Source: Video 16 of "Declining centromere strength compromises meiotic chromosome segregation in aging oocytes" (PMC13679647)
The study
The authors examine spindle microtubules and centromere proteins in mouse oocytes from young and older females, and use TRIM-Away (injected antibody plus TRIM21, which sends the antibody's target for degradation) to remove the centromeric histone CENP-A acutely.

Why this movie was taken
It shows the partial-depletion condition. A prophase-arrested oocyte from a young mouse was injected with TRIM21 mRNA and a commercial CENP-A antibody (Ab2) at one-fifth of the usual dose, meant to remove only part of the CENP-A, then released from arrest. Video 15 is the matching control; the frames carry no treatment label, so the identification rests on the file name and caption. Single panel: microtubules gray (mClover3-MAP4), chromosomes magenta (H2B-mScarlet). Confocal z-stacks every 6 min at 37°C; whether frames are projections is not stated. Printed clock 0.0 to 15.9 h, with time given relative to germinal vesicle breakdown (GVBD). Scale bar 10 µm.

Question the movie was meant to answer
How do the chromosomes and spindle behave during meiotic division when CENP-A is partially targeted for degradation?

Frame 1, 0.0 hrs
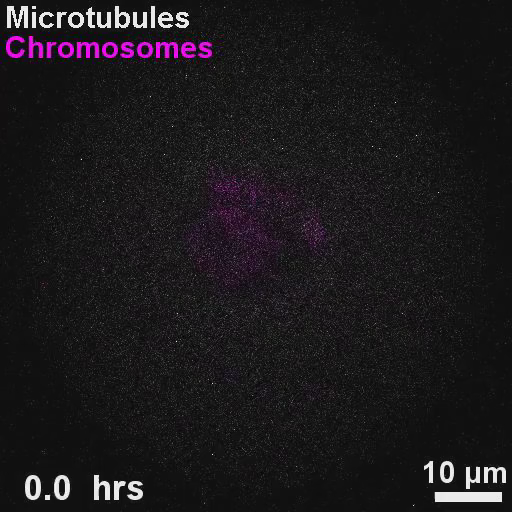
The mouse oocyte is at the starting point of meiosis I, with its chromosomes still gathered in the former nuclear region and no spindle built yet. Normally, once the nuclear envelope breaks down, 20 bivalents (paired homologues held by crossovers and cohesin) condense, and microtubules grow around them from acentriolar organizing centres and from chromatin, because the oocyte lacks centrioles. The resulting ball becomes bipolar over hours, kinetochores attach and align the bivalents, and anaphase sends one homologue set into a small polar body.

CENP-A is the histone that marks each centromere and supports the kinetochore. Here TRIM21 and a low antibody dose should have removed part of it, so the test is whether weakened centromeres still attach, align and segregate chromosomes; neither CENP-A nor its loss is visible in this movie.

H2B marks a patchy, irregular domain about 20 µm across, with denser patches beside a more diffuse mass; individual bivalents are not resolved, so condensation is probably incomplete. MAP4 is spread through the roughly 65 µm cell without an aster or fibres, as expected if few stable microtubules have assembled, although the dim, noisy signal could hide small ones. The clock places this at GVBD; the envelope itself is unlabelled.

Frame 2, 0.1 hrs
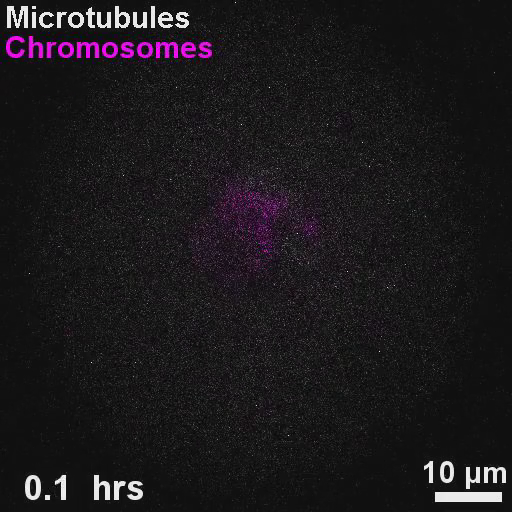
The oocyte's chromatin is being rearranged as meiosis I begins, while spindle assembly remains undetectable or barely started. Over about six minutes, H2B signal in the main mass has become more concentrated in a bent band along one flank, leaving a fainter area beside it. The separate patch now looks smaller and rounder, and lies slightly nearer the main mass. Continuing condensation and gathering of bivalents after envelope breakdown could explain this, but so could chromatin rotating or shifting through the focal plane, and single bivalents still cannot be followed.

MAP4 remains mostly dispersed through the cytoplasm. A very faint haze between the main chromatin and the outlying patch might be the first microtubules, which in mouse oocytes typically grow close to chromosomes, but it barely exceeds the noise and has no fibres or focus. Kinetochore attachment has yet to be tested, so nothing here can be attributed to CENP-A loss.

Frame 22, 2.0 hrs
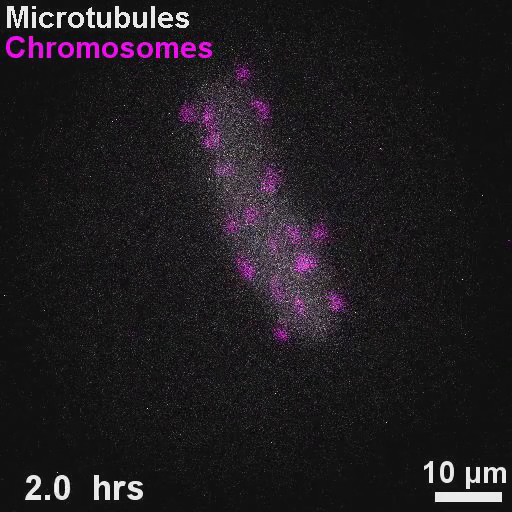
The oocyte has built a microtubule array and is stretching it lengthwise before its chromosomes have aligned. MAP4-marked foci appeared beside the chromatin by 0.3 h and merged into a mass enclosing it by about 1 h, while the diffuse H2B resolved into compact bodies. The mass then lengthened from roughly 25 to over 40 µm and narrowed, carrying chromosomes apart along its whole length. Many sit on its surface, and some lie at or just beyond its ends, with no equatorial plate.

Motor-driven sliding of antiparallel microtubules probably powers this extension. Mouse oocytes usually still have a ball-like or barely bipolar spindle at this stage, so the elongation looks early and excessive. Kinetochores weakened by CENP-A loss might fail to restrain sliding or hold chromosomes centrally; in other work, oocytes carrying an NDC80 mutant that cannot stabilize attachments form excessively long bipolar spindles (PMC12214816). The study's two control oocytes never exceed about 28-31 µm before anaphase, whereas a full-dose CENP-A TRIM-Away oocyte over-extends to about 50 µm, so the stretch probably follows from CENP-A targeting, although each comparison is a single cell. Whether the bodies are intact bivalents or separated homologues is unresolved.

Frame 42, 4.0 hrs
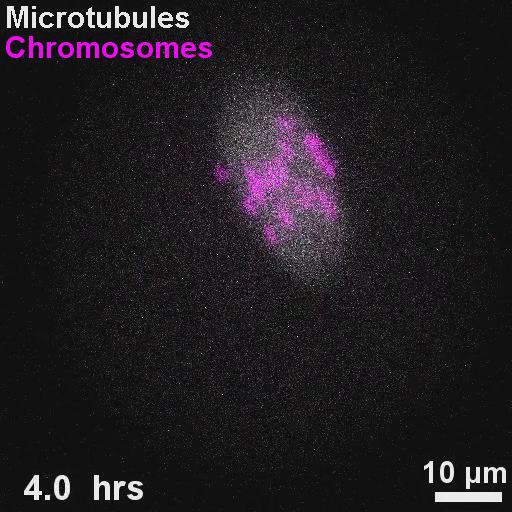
The spindle has reversed its over-extension, and the chromosomes are congressing toward its middle. It lengthened slightly to about 45-48 µm and held there until roughly 3.0 h, then shortened to about 31-33 µm and broadened a little, mostly by 3.7 h. Central clusters were already forming at 3.0 h, before the main shortening. Stragglers along the sides and near both ends came in later, leaving a loose, irregular belt with one chromosome still out on the flank rather than a tight plate.

Engaged kinetochores linked through bivalents could supply an inward pull that opposes antiparallel sliding and couples shortening to gathering. That coupling is not obligatory, however: a full-dose CENP-A TRIM-Away oocyte also shortens, from about 50 to 30 µm between 3.1 and 4.0 h, while its chromosomes stay scattered. Shortening may therefore come partly from the microtubule array itself, and chromokinesins pushing on arms could centre chromosomes without mature attachments. Spindle tilt may exaggerate the change, since the chromosomes briefly looked ring-like.

The gathering, more than the shortening, sets this oocyte apart from the full-dose one, so enough centromere function probably remains after partial targeting. Attachment correctness remains open.

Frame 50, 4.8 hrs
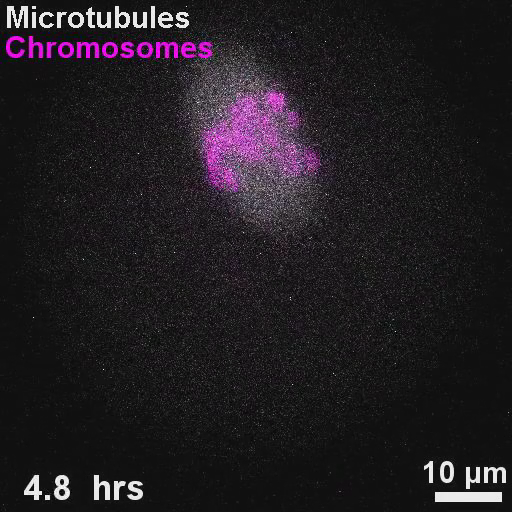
The oocyte is still sorting its chromosomes into the spindle middle, and the whole spindle is shifting toward the nearest cortex. The flank chromosome rejoined the group by 4.1 h, but another body then lay near the cortex-side pole and returned by about 4.4 h. One or two others trailed on the opposite half until 4.5 h. By 4.8 h all visible chromosomes form one broad, bent belt, still not a tight plate.

These excursions suggest that attachments are still being made, released and corrected, which is also common in normal mouse oocytes at this stage. They therefore do not by themselves indicate CENP-A loss.

The spindle stays near 30-33 µm and bipolar, supporting restored force balance, while its leading pole moves several micrometres to lie close to the cell edge. Actin (FMN2-dependent in other work) probably drives this off-centre positioning for a small polar body, though cell drift may contribute. No anaphase separation is visible.

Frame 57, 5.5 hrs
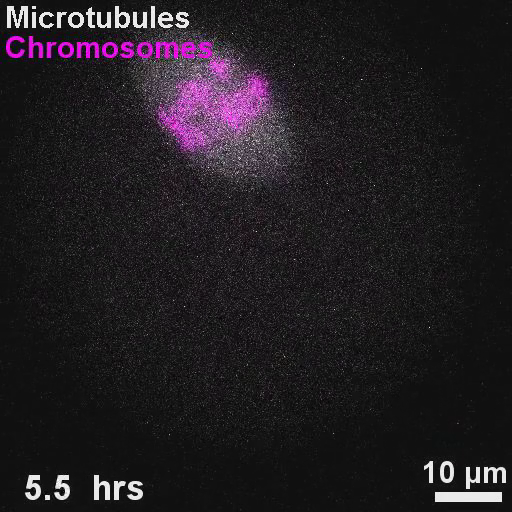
The oocyte continues to carry its spindle toward the cortex while some chromosomes still move in and out of the central belt. The spindle advances about 8 µm and swings roughly 15-20°, more than the faint cell outline appears to drift, so active positioning now looks likelier than drift alone. It stays bipolar and near 30 µm, so the over-elongation has not returned.

The single belt at 4.8 h was transient. By 4.9 h one chromosome body separates on its cortex-facing side and still lies apart at 5.5 h, while a group trailing on the opposite half is drawn in by about 5.3 h. The belt narrows somewhat but remains uneven. Congression forces therefore still work, probably alongside unstable or uncorrected attachments; partial CENP-A loss could contribute, but so could normal prometaphase correction.

At 5.5 h the belt shows two lobes around a gap, but they remain connected, and rotation could open such a gap, so this is not clear anaphase.

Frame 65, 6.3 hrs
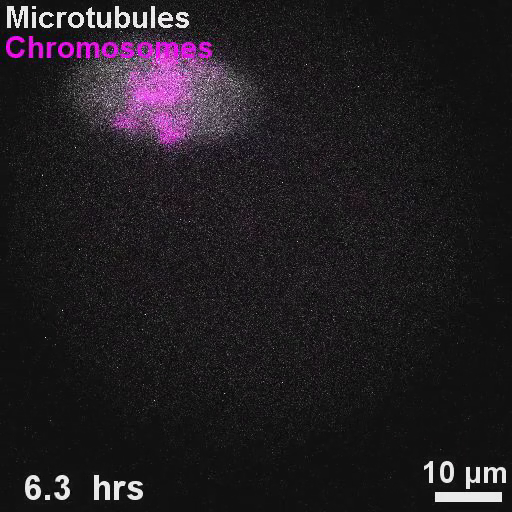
The oocyte is compacting most of its chromosomes into a metaphase-like plate while its spindle turns against the cortex. The two lobes seen at 5.5 h close up by about 5.8 h, and the body on the cortex-facing side is no longer separate by 5.6 h, so the gap was not anaphase. The main H2B mass narrows to roughly 8-9 µm along the spindle axis, suggesting that enough kinetochore or chromokinesin force remains to centre most bivalents.

Alignment is still incomplete. From 5.6 h onward, a small body persists at the spindle edge on the leading half, and a cluster at the plate's inner end stays only loosely joined. These may be poorly attached bivalents, or weakened centromeres slow to correct attachments, though stragglers also occur in normal oocytes.

The spindle stays bipolar and near 28 µm, but swings nearly 40° and travels about 8 µm, ending more parallel to the nearby cortex. Uneven actin forces could turn it; it is not yet oriented for polar-body extrusion.

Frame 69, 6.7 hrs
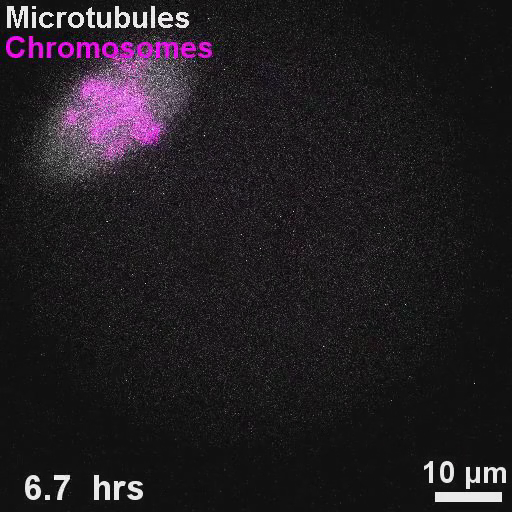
The oocyte is moving its spindle along the cortex rather than turning one pole outward, while the chromosomes still fail to form a stable plate. The spindle stays bipolar and about 28 µm long. It travels roughly 8 µm and swings about 40°, mostly after 6.4 h, ending nearly parallel to the adjacent cortex. Uneven actin flow or pushing could drive this. Rotation of the whole oocyte could contribute, although the axis turns more than the spindle's path around the cell centre would predict.

The straggler on the leading half moves closer to the equator by 6.5 h, so it is probably still being pulled or pushed inward, but it continues to protrude at 6.7 h. Another small body now projects toward the pole on the cortex-facing side. The main mass is broader along the axis, at roughly 10-12 µm, so the compaction at 6.3 h did not hold, though changing tilt may exaggerate the loss.

Attachment correction may therefore continue, but no two sets separate, so anaphase has not visibly begun.

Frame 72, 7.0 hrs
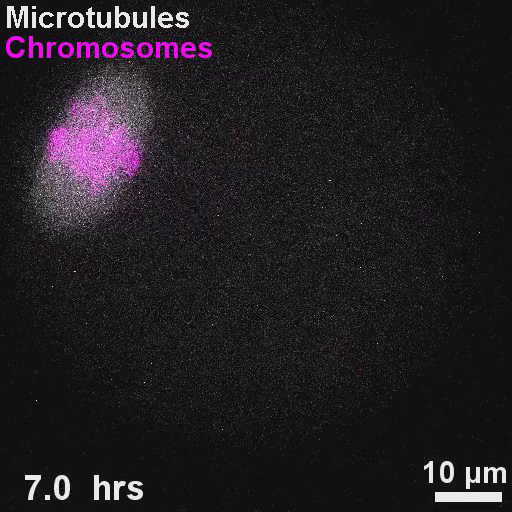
The oocyte is drawing its outlying chromosomes back toward the spindle equator while the spindle keeps sliding along the cortex. The leading-half straggler and the small cortex-side body both merge with the main H2B mass by about 6.9 h. A fainter group on the trailing half, which my last note missed because it was partly hidden by the label, stays apart until 6.9 h and joins the mass by 7.0 h. Inward forces from kinetochores or chromokinesins therefore still act on both half-spindles, arguing against a complete loss of congression.

The result is one lobed, roughly cross-shaped mass, still about 13 µm along the axis, so the chromosomes are collected rather than tightly aligned. Tilt and overlap could hide small gaps.

The spindle stays bipolar, near 26 µm, but travels about 6 µm and turns roughly 25°, remaining nearly parallel to the cortex. Continued cortical actin forces could drive this, with some whole-cell rotation. No homologue sets separate.

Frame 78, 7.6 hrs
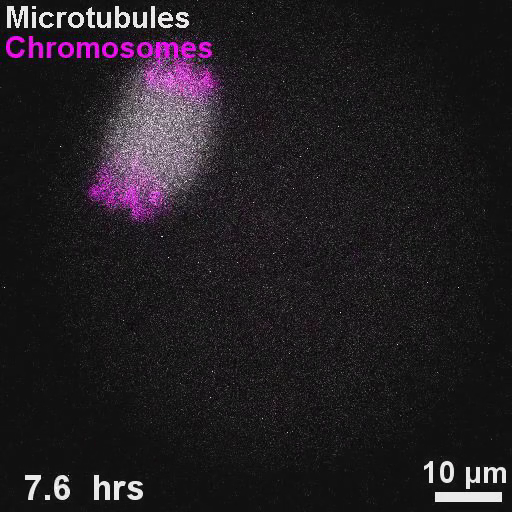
The oocyte has entered anaphase I: its chromosomes, one connected mass at 7.4 h, form two sets about 13 µm apart at 7.5 h and 18 µm apart at 7.6 h. Before this, outlying chromosomes drew inward, leaving a denser but still thick block about 11-12 µm along the axis. In normal meiosis, APC/C activates separase, which cleaves arm cohesin and frees homologues, so the checkpoint was probably satisfied despite imperfect alignment.

The sets reach the spindle ends while overall length stays near 26 µm, implying mainly poleward movement rather than spindle elongation so far. MAP4 now marks a broad central spindle between them.

The clean split fits working kinetochores, but separation alone does not show them to be normal: a full-dose CENP-A TRIM-Away oocyte also pulls its chromosomes into two masses, although from a scattered arrangement. One faint body trails the inner set at 7.5 h and nearly joins it by 7.6 h, a mild lag at most. Similar-looking sets do not prove correct segregation.

The axis remains closer to parallel than perpendicular to the adjacent cortex, though one set lies closer to the edge; no polar body is visible.

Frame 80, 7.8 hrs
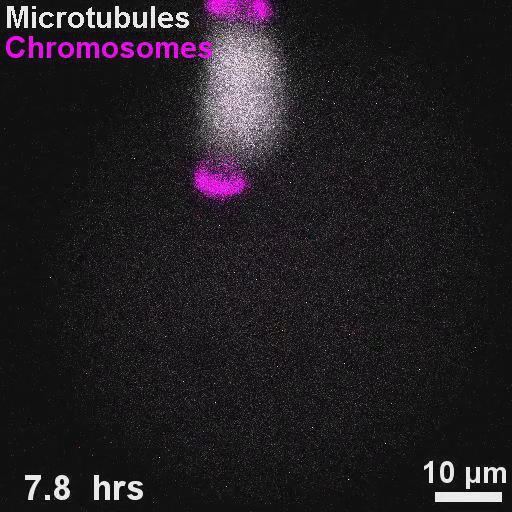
The oocyte has moved into anaphase B-like elongation and is turning its spindle outward, probably starting polar-body extrusion. The homologue sets move from about 18 µm apart to about 24 µm by 7.7 h and at least 25 µm by 7.8 h, while the MAP4-marked central spindle narrows and brightens. In other cells, antiparallel sliding by kinesins lengthens the spindle as PRC1-type crosslinkers bundle the midzone, which would fit here.

Each set gathers tightly. The inner one shrinks from about 12 to 8-9 µm wide, with only a faint fringe facing the spindle, so the earlier lag has largely resolved and no chromosome is visibly left between the sets. Partial CENP-A targeting therefore did not block bulk segregation, though the image cannot count chromosomes.

The axis swings only about 18°, but the spindle also travels some 35° around the cell centre in the opposite sense, and together these bring it from nearly cortex-parallel to close to radial. Opposed turns of this kind argue against simple in-plane rolling of the whole oocyte and for a spindle that reorients within it. The outer set lies beyond the cell's rounded contour, suggesting a protrusion, but the field edge clips it. No furrow or midzone pinching is visible.

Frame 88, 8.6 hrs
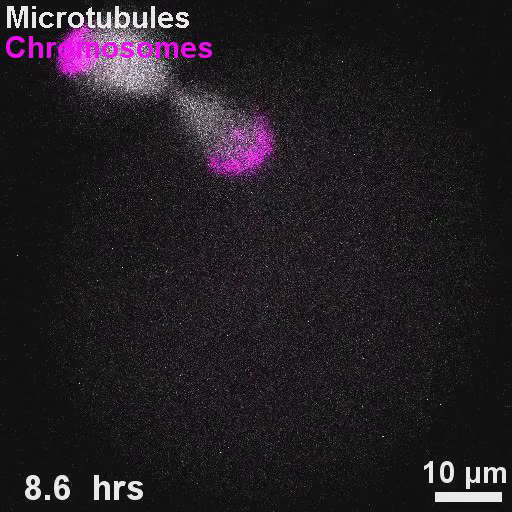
The oocyte is in late anaphase I to telophase, and cytokinesis is probably closing off the first polar body. The MAP4-marked central spindle narrows into a waist by about 8.3 h. By 8.5 h it has pinched to a thin neck, with a dark line across it that is typical of a forming midbody. Ring contraction is probably squeezing the bundles, and because the neck sits near the oocyte's rounded edge, with the outer set about 14 µm beyond it, this supports the protrusion I suspected earlier. Membrane and actin are unlabelled, and a connection remains.

The sets separate only slowly now, from about 26 to 29 µm, so most elongation is over. The division axis swings roughly 70° and ends oblique to the radius, perhaps partly through whole-cell rotation.

The retained set loosens from a tight cap into a cup about 10-11 µm across, with microtubules fanning into it, possibly the start of reorganization toward meiosis II. No chromosome is visibly trapped at the neck, so bulk segregation succeeded, but copy number remains untested.

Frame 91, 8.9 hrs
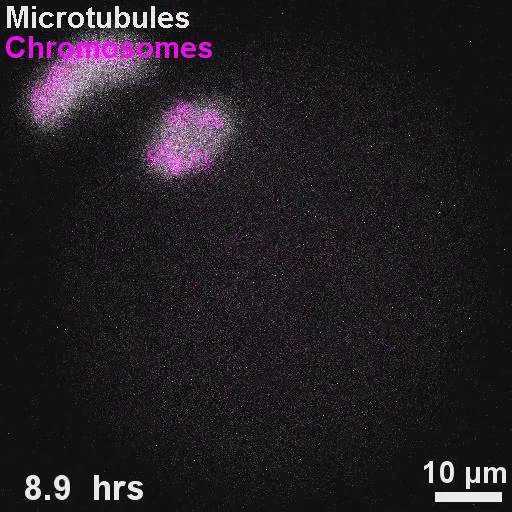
The oocyte is passing directly from meiosis I into meiosis II: it dismantles the central spindle and rebuilds the retained microtubules around its chromosomes. The MAP4 neck fades to a faint stub by 8.7 h and is gone by 8.8 h, leaving a dark gap between the two masses. This fits completed furrowing, but a midbody out of focus could remain, and membrane abscission is not visible.

The retained microtubules round up from a fan into a ball about 12-13 µm across by 8.8 h. The cup of chromosomes breaks into compact clumps mostly around its surface, which by 8.9 h lie in two uneven groups within one continuous array. This resembles early prometaphase II, not another anaphase; in other work, renewed CDK1 activity keeps chromosomes condensed without an interphase.

The retained mass also shifts about 8 µm back toward the polar body, whose own chromatin and microtubules spread into a crescent roughly 20 µm long. Partial CENP-A targeting has not blocked this transition; whether dyads align remains to be seen.

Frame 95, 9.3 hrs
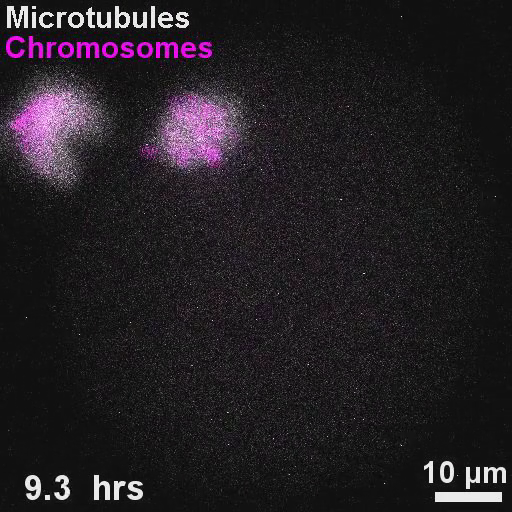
The retained chromosomes are being gathered in a newly bipolar meiosis II spindle, but at least one stays outside the group. The two groups at 8.9 h merge by 9.0 h, supporting prometaphase II over another anaphase. By 9.1 h the MAP4 array has stretched from about 13 to 17 µm, and most H2B signal forms a central band roughly 6 µm thick. Probably microtubule sorting sets up two poles while kinetochores or chromokinesins centre the dyads.

The band is brief: by 9.3 h chromosomes fill a rounder array about 13 µm across, which could be lost alignment or a spindle tilting toward end-on view.

A small H2B body appears at the polar-body-facing tip by 9.0-9.1 h and lies just beyond the array at 9.3 h. It may be a poorly attached dyad or a prematurely separated chromatid. Weakened centromeres could cause this, but so could ordinary early congression.

The polar body's chromatin curls into a C as it shifts several micrometres around the oocyte, still holding microtubules.

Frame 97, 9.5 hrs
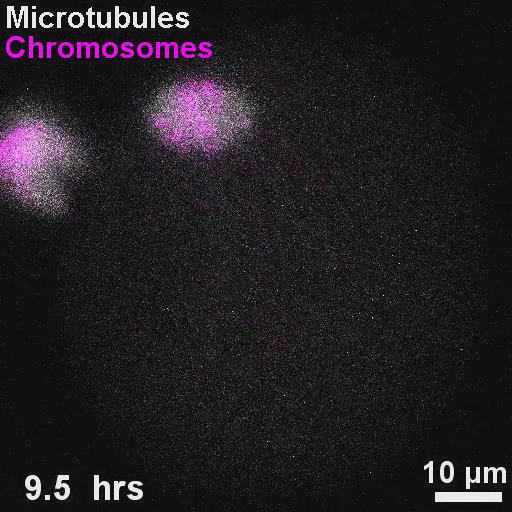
The oocyte is drawing its outlying chromosome into the meiosis II spindle as the array becomes clearly bipolar again. The small H2B body that lay just beyond the microtubules at 9.3 h touches their edge at 9.4 h, and by 9.5 h the nearest candidate lies within the polar-body-facing half, close to the main group. A kinetochore or chromokinesin has probably engaged it, so a permanently unattached chromosome now looks less likely, though whether it is a dyad or a lone chromatid stays unresolved.

MAP4 lengthens from about 13 to 16-17 µm, mostly after 9.4 h, and most chromosomes return to an uneven central band. This quick recovery favours spindle tilt for the round appearance at 9.3 h, although true reshaping remains possible. A faint H2B spot near the opposite pole suggests that alignment is still incomplete, as expected in prometaphase II.

The polar body moves about 5 µm farther around the oocyte, which widens its separation from the spindle; its chromatin is partly outside the field.

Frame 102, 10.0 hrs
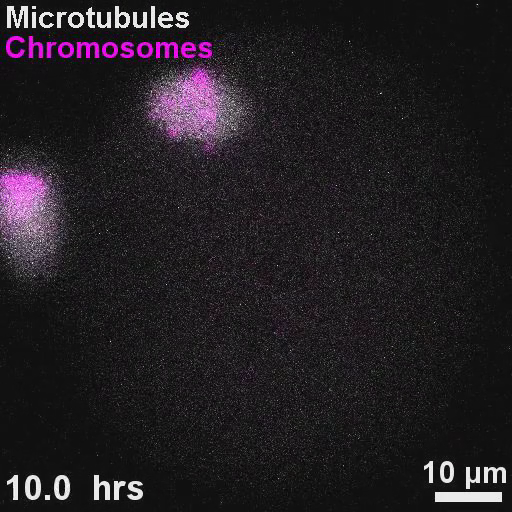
The oocyte is still in prometaphase II, and its chromosomes have not settled into a plate. The MAP4 array shortens from about 16 to 14 µm by 9.6 h and stays rounder, so the clear bipolar shape at 9.5 h did not hold; tilt or continuing pole organization could explain this. The H2B spot near the far pole is no longer separate from 9.6 h, but clumps remain at the array's edges. By 10.0 h a dense, uneven band crosses the spindle beside a looser group filling the polar-body-facing half, leaving the opposite half mostly chromosome-free. Dyads are probably still making and correcting attachments. Weakened centromeres could slow this, but normal prometaphase II remains a sufficient explanation.

The polar body slides another 6-8 µm around the oocyte. Its forked microtubules become one tapering array by 9.8 h, with chromatin capping one end, through reorganization or simply rotation that overlaps the arms. The edge of the field still clips it.

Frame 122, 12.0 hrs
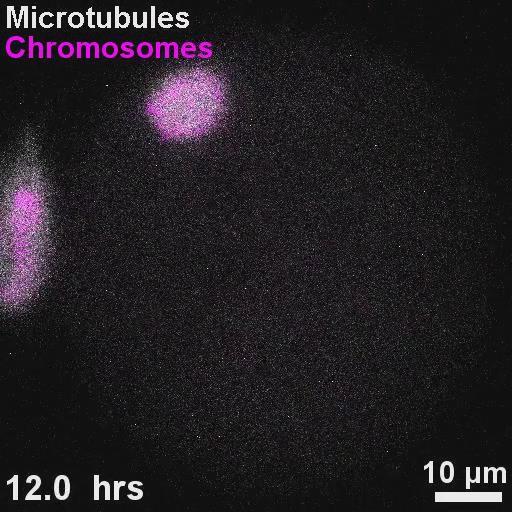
The oocyte is holding in meiosis II without a second anaphase, and its spindle has either turned end-on or remained a disordered ball. By 10.3 h the chromosome-free half seen at 10.0 h is gone. MAP4 and H2B then overlap in a disc about 12 µm across through 12.0 h, with denser H2B often at its rim. Chromosomes on a plate viewed down the spindle axis would look like this, but so would dyads scattered over a collapsed spindle, so alignment cannot be judged. One small body outside the lower edge at 10.3 h is no longer separate by 10.7 h, probably drawn in. EMI2 normally blocks APC/C here until fertilization.

The polar body changes more. Its chromatin caps one end of the microtubules until about 11.0 h. By 11.7 h MAP4 reaches well past that cap, and by 12.0 h H2B runs about 18 µm along the array. Its chromosomes have probably spread along microtubules without forming a plate, although rotation and the clipped edge could contribute.

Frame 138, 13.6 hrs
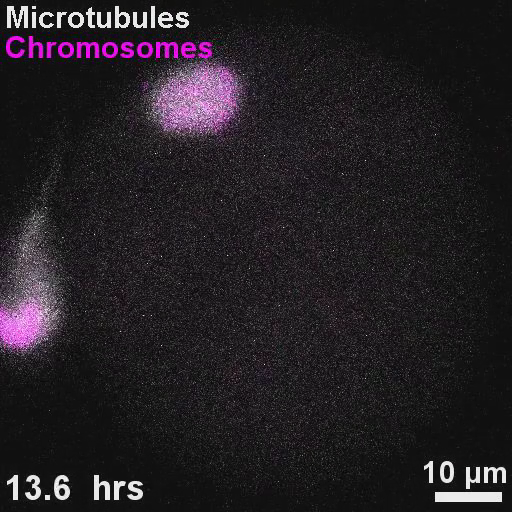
The oocyte remains in meiosis II without a second anaphase, consistent with EMI2-dependent arrest. Its retained MAP4 array stays a broad disc, lengthening only from about 12 to 13-14 µm by 13.6 h. H2B then looks denser on the half away from the polar body, with more chromosome-free MAP4 on the facing half. The spindle may be tilting back toward a side view, but no plate is resolved. A faint H2B spot lies just outside the polar-body-facing edge at 13.6 h, possibly a poorly attached dyad or chromatid, though one sighting cannot establish a lasting error.

The polar body gathers its chromatin steadily. The strip about 18 µm long at 12.0 h shortens from its spindle-facing end into a bright clump, with about 7-8 µm visible, while MAP4 draws out into a thin, fading tail. The spreading I described earlier was therefore transient. Pole-directed transport or chromatin compaction could cause this, though rotation and the clipped edge also fit. It need not reflect CENP-A loss.

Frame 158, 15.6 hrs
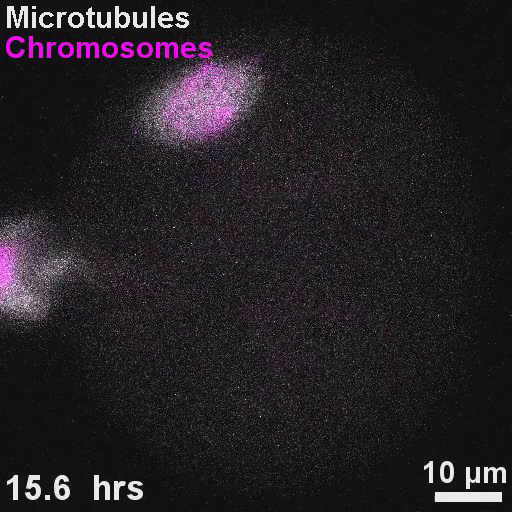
The oocyte holds its meiosis II arrest, and its spindle now appears as a bipolar barrel with chromosomes centred between two poles. MAP4 extends gradually from about 14 to 19-20 µm, mostly by 14.9 h, and H2B-free regions emerge at both ends. This favours my earlier end-on explanation over a permanently disordered ball, although real elongation could contribute. The spindle lies nearly parallel to the cortex, as is usual in arrested mouse eggs. H2B still spans roughly 10 µm along the axis: an obliquely viewed plate and imperfect alignment both fit. The spot outside the spindle at 13.6 h does not clearly persist, so it gives no evidence of a lasting error.

The polar body's thin microtubule tail persists rather than simply fading. It swings from along the oocyte's edge to overlie the oocyte by 14.9 h, then bends and shortens by 15.6 h while MAP4 spreads into several lobes. Polar-body rotation and bundle disassembly probably combine; the overlap does not prove cytoplasmic continuity, and the chromatin is clipped by the field.

